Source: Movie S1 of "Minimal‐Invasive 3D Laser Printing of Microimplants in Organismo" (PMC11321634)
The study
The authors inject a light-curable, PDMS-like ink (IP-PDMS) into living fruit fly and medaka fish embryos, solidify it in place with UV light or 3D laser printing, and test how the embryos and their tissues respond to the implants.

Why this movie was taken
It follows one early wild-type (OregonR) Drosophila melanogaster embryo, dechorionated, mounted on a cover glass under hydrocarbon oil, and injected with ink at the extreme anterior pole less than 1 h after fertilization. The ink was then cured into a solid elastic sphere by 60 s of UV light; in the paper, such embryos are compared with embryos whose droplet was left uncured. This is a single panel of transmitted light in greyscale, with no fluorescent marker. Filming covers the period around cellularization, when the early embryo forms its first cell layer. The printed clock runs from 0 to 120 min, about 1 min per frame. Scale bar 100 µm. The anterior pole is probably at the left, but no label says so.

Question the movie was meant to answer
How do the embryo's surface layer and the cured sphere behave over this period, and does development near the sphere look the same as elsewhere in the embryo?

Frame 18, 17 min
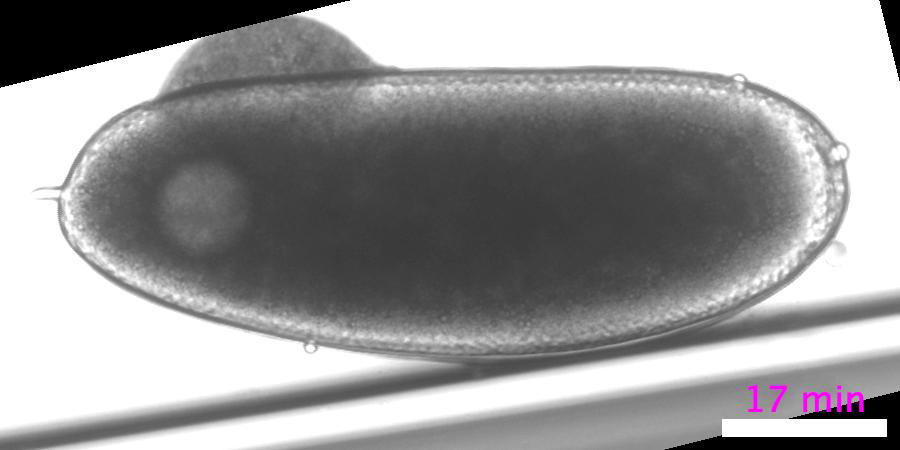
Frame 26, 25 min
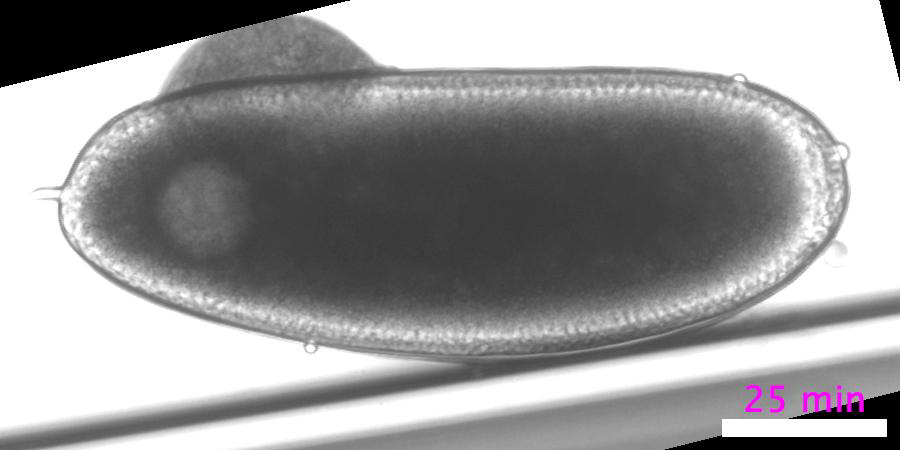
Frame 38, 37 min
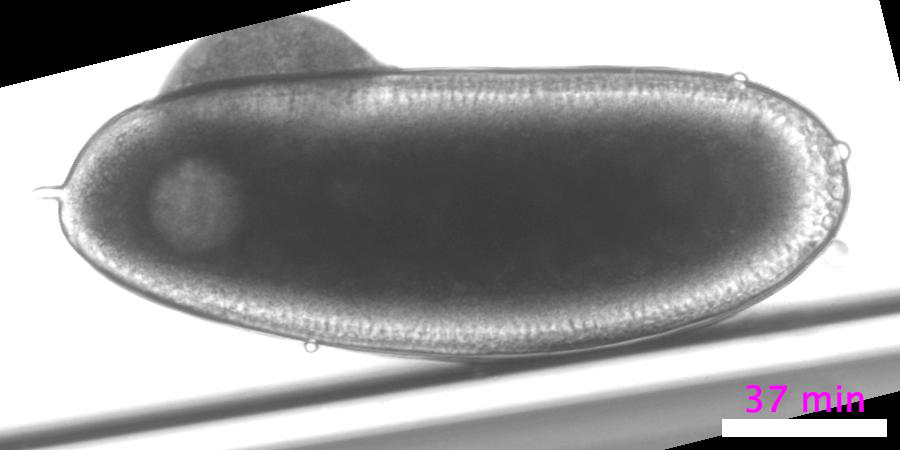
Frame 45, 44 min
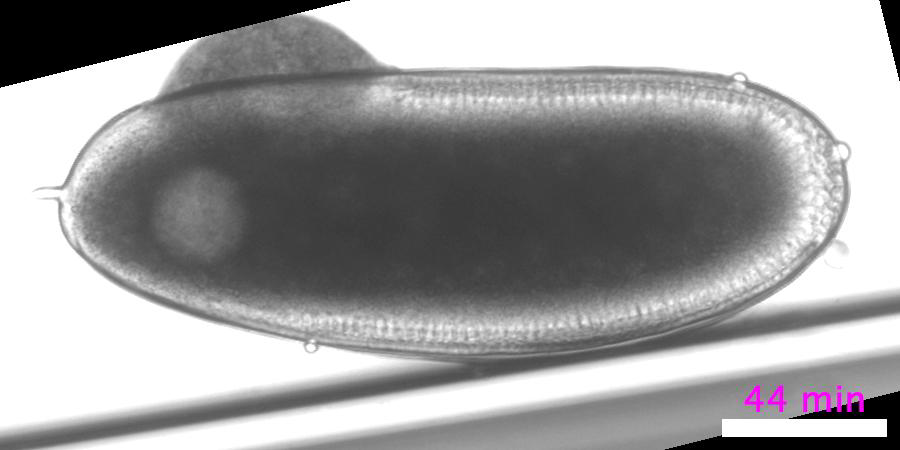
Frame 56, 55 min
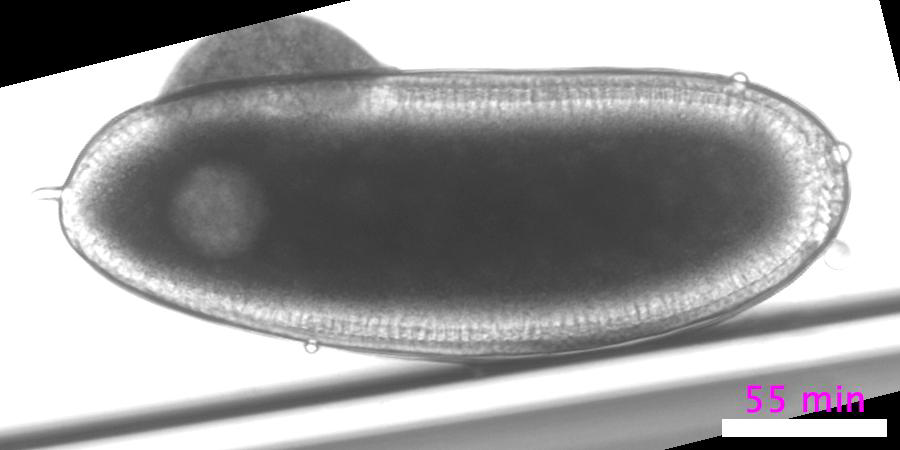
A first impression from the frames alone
The anterior-only mitotic change spreads very slowly, then stops at a border. Seen: after the whole cortex passes a first smoothing, contraction and relaxation (10-17 min), a second smoothing starts at the tip at 33-34 min. It reaches about 160 µm along the lower flank by 44 min and stops by about 47 min, roughly 15 µm/min. The trunk keeps its radial units. Known: syncytial mitoses normally sweep the whole embryo as fast Cdk1 waves lasting minutes or less, and the authors describe an extra anterior division. The slow spread and arrest are not explained by the background. Inference: this may not be a travelling trigger wave. Each patch could enter mitosis on its own delay, set by a gradient of nuclear density that is lowest near the injection site, and the border would mark the density at which cycle 14 arrest holds. The anterior interphase before it (about 17-33 min) is short, as if this region ran a cycle 13-like interphase again.

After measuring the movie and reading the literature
Extra head-end division creeps, then stops mid-embryo
In one fly embryo with a solid bead near its front end, what looks like an extra round of nuclear division starts at the tip, creeps backward at roughly 16-29 µm per minute depending on the measure, and halts about 200 µm from the tip, while the rest of the embryo does not take part.

What cannot be tested comes first: there is one unlabelled embryo, no second movie, no chromosome marker, and no usable density map. The claims below are about two flanks of that embryo.

The embryo first undergoes cortical smoothing and yolk contraction over its whole surface at 10-17 min, which I take to be its last normal syncytial mitosis. About half an hour later a second pass occurs only at the anterior end: the beaded nuclear layer smooths and thins while the trunk keeps its radial units.

The reader's observation holds. By brightness, entry on the lower flank moves from 36.6 min at 15 µm to 45.7 min at 175 µm, 16 µm/min and close to linear. The trough fades at 190-205 µm on the lower flank and near 230 µm on the upper. Net delay and border appear on both flanks, a steady spread on one: the first 80 µm of the upper flank enter together. Texture gives a faster and more step-like entry, 23 and 29 µm/min, so 15 µm/min is the slow end of the range.

Two measurements refine the interpretation. The preceding pass was already tip-first by about 3 min on the lower flank, so about a third of the delay is inherited. The rest accompanies an interval between passes that lengthens from 23.7 to 29.0 min on the lower flank and from 22.5 to 32.5 min on the upper. This fits a local delay that grows toward the border. Against it, trough-to-trough gaps on the lower flank are almost constant beyond 70 µm.

The second pass also narrows toward the border, from about 9 to 4 min by brightness on both flanks. The first pass does not narrow comparably although the yolk moved more, but its trough is shallow at the tip. Texture agrees in sign with borderline confidence, so I do not claim coordinated exit.

A slow trigger wave remains possible: the lower flank alone could be a constant-speed front. Low density is the authors' proposed cause; my spacing estimate failed its own check, so neither a density gradient nor a density threshold at the border is tested.

The paper already reports lower anterior density, an extra anterior division and shifted cellularization; its Fig. 3 shows stills without division timing. Partial extra divisions in low-density regions are known from shkl mutants, and slowing mitotic waves are known. What remains new is the measured front, stopping position and interphase lengthening in one implanted wild-type embryo. Histone-RFP with a Cdk1 sensor, mapping density before 33 min against entry and exit, would decide.

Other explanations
1) Slow trigger wave. FOR: lower-flank brightness entry is near one constant speed (15-19 µm/min in sub-windows), part of the reader's own refuter. AGAINST: no constant speed on the upper flank or in texture. A delay gradient and a trigger wave are not exclusive. Likelihood 0.3. 
2) Repeat of the previous wave's offset. FOR: lower trough-to-trough gap 32.0-32.6 min from 70 to 190 µm (30.2-31.6 nearer the tip) and recovery gap 32.1-34.0. AGAINST: entry about twice as slow as in the first pass; the upper recovery gap grows from 31.5 to 37.1 min. Explains about a third of the entry lag; sole cause 0.15. 
3) Bulk yolk flow or focus. FOR: the sphere shifts in both passes (y 200 to 232 at 10-14 min; 208 to 222 at 40-46 min), so brightness timing is partly flow. AGAINST: texture is lost too, both flanks darken, no trunk trough. Also, the first pass had the larger shift but its trough width is nearly even along the flank (-0.7 min/100 µm on both flanks, against -3.7 and -2.4 in the second pass), so flow of that kind does not by itself narrow the trough; but the first-pass trough at the tip and on the upper flank is very shallow, so this control is weak. Sole cause 0.05. 
4) Ink shadow on the upper flank, about 90-215 µm: static, absent from the lower flank, but it lowers contrast just where the upper front slows.

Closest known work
Nearest opened: PMC12678481. shkl (Cullin-5) embryos have non-uniform density along the A/P axis and frequent partial extra divisions at the posterior pole in low-density regions, with asynchronous divisions sampled along the mitotic wave. Same: low density, partial extra division, asynchrony. Different: genetic, posterior. What is left as new: an implanted, wild-type, anterior case with a measured entry front, stopping position and interphase lengthening. 
PMC9090985, Hayden 2022, cited there for collective sensing of the N/C ratio: tried, not open. From memory only, a further Hayden paper reports that density-induced delays turn fast sweep waves into slow trigger waves; searches and a guessed id did not reach it. It may already cover this and would favour rival 1. 
PMC3813724 (opened): wavefronts move in from near both poles at constant speed, slowing about 0.71-fold per cycle; metaphase and anaphase fronts have equal speed. Here lower-flank entry slows about 2-fold by brightness. 
PMC9259616 (opened): in cricket, cycle length rises with local density and synchrony falls; Drosophila nuclei within a cycle are said to share one period. 
PMC5374399 (opened): mh haploid embryos with whole-embryo extra division and variable density; no partial front in the passages read.
PMC6027435 (opened): interview, background only.

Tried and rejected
1) Nuclear spacing by Fourier peak or centroid: fails its check, since it does not shrink after the division; density is therefore unmeasured. 2) Frame-to-frame correlation (a first version, a check, gave no output): upper flank disrupted at about 31-53 min within about 200 µm of the tip, but at onset nearly together (30-32 min to about 130 µm), which speaks against a steady front there; lower flank dips late toward 130-150 µm. Sharp horizontal edges at 10 and 18 min suggest bulk motion, so not used for speed. 3) First-pass timing from trough minima on the upper flank and lower tip: depth 0-0.07, unreliable. 4) Texture half-fall: noisy (sd 0.5-1.9 min), non-monotonic at 80-140 µm, faster than brightness. 5) My first wording, that nuclei leave almost together: withdrawn from the headline, because upper-flank recovery runs at 24 µm/min over 20-160 µm and the texture test is borderline.

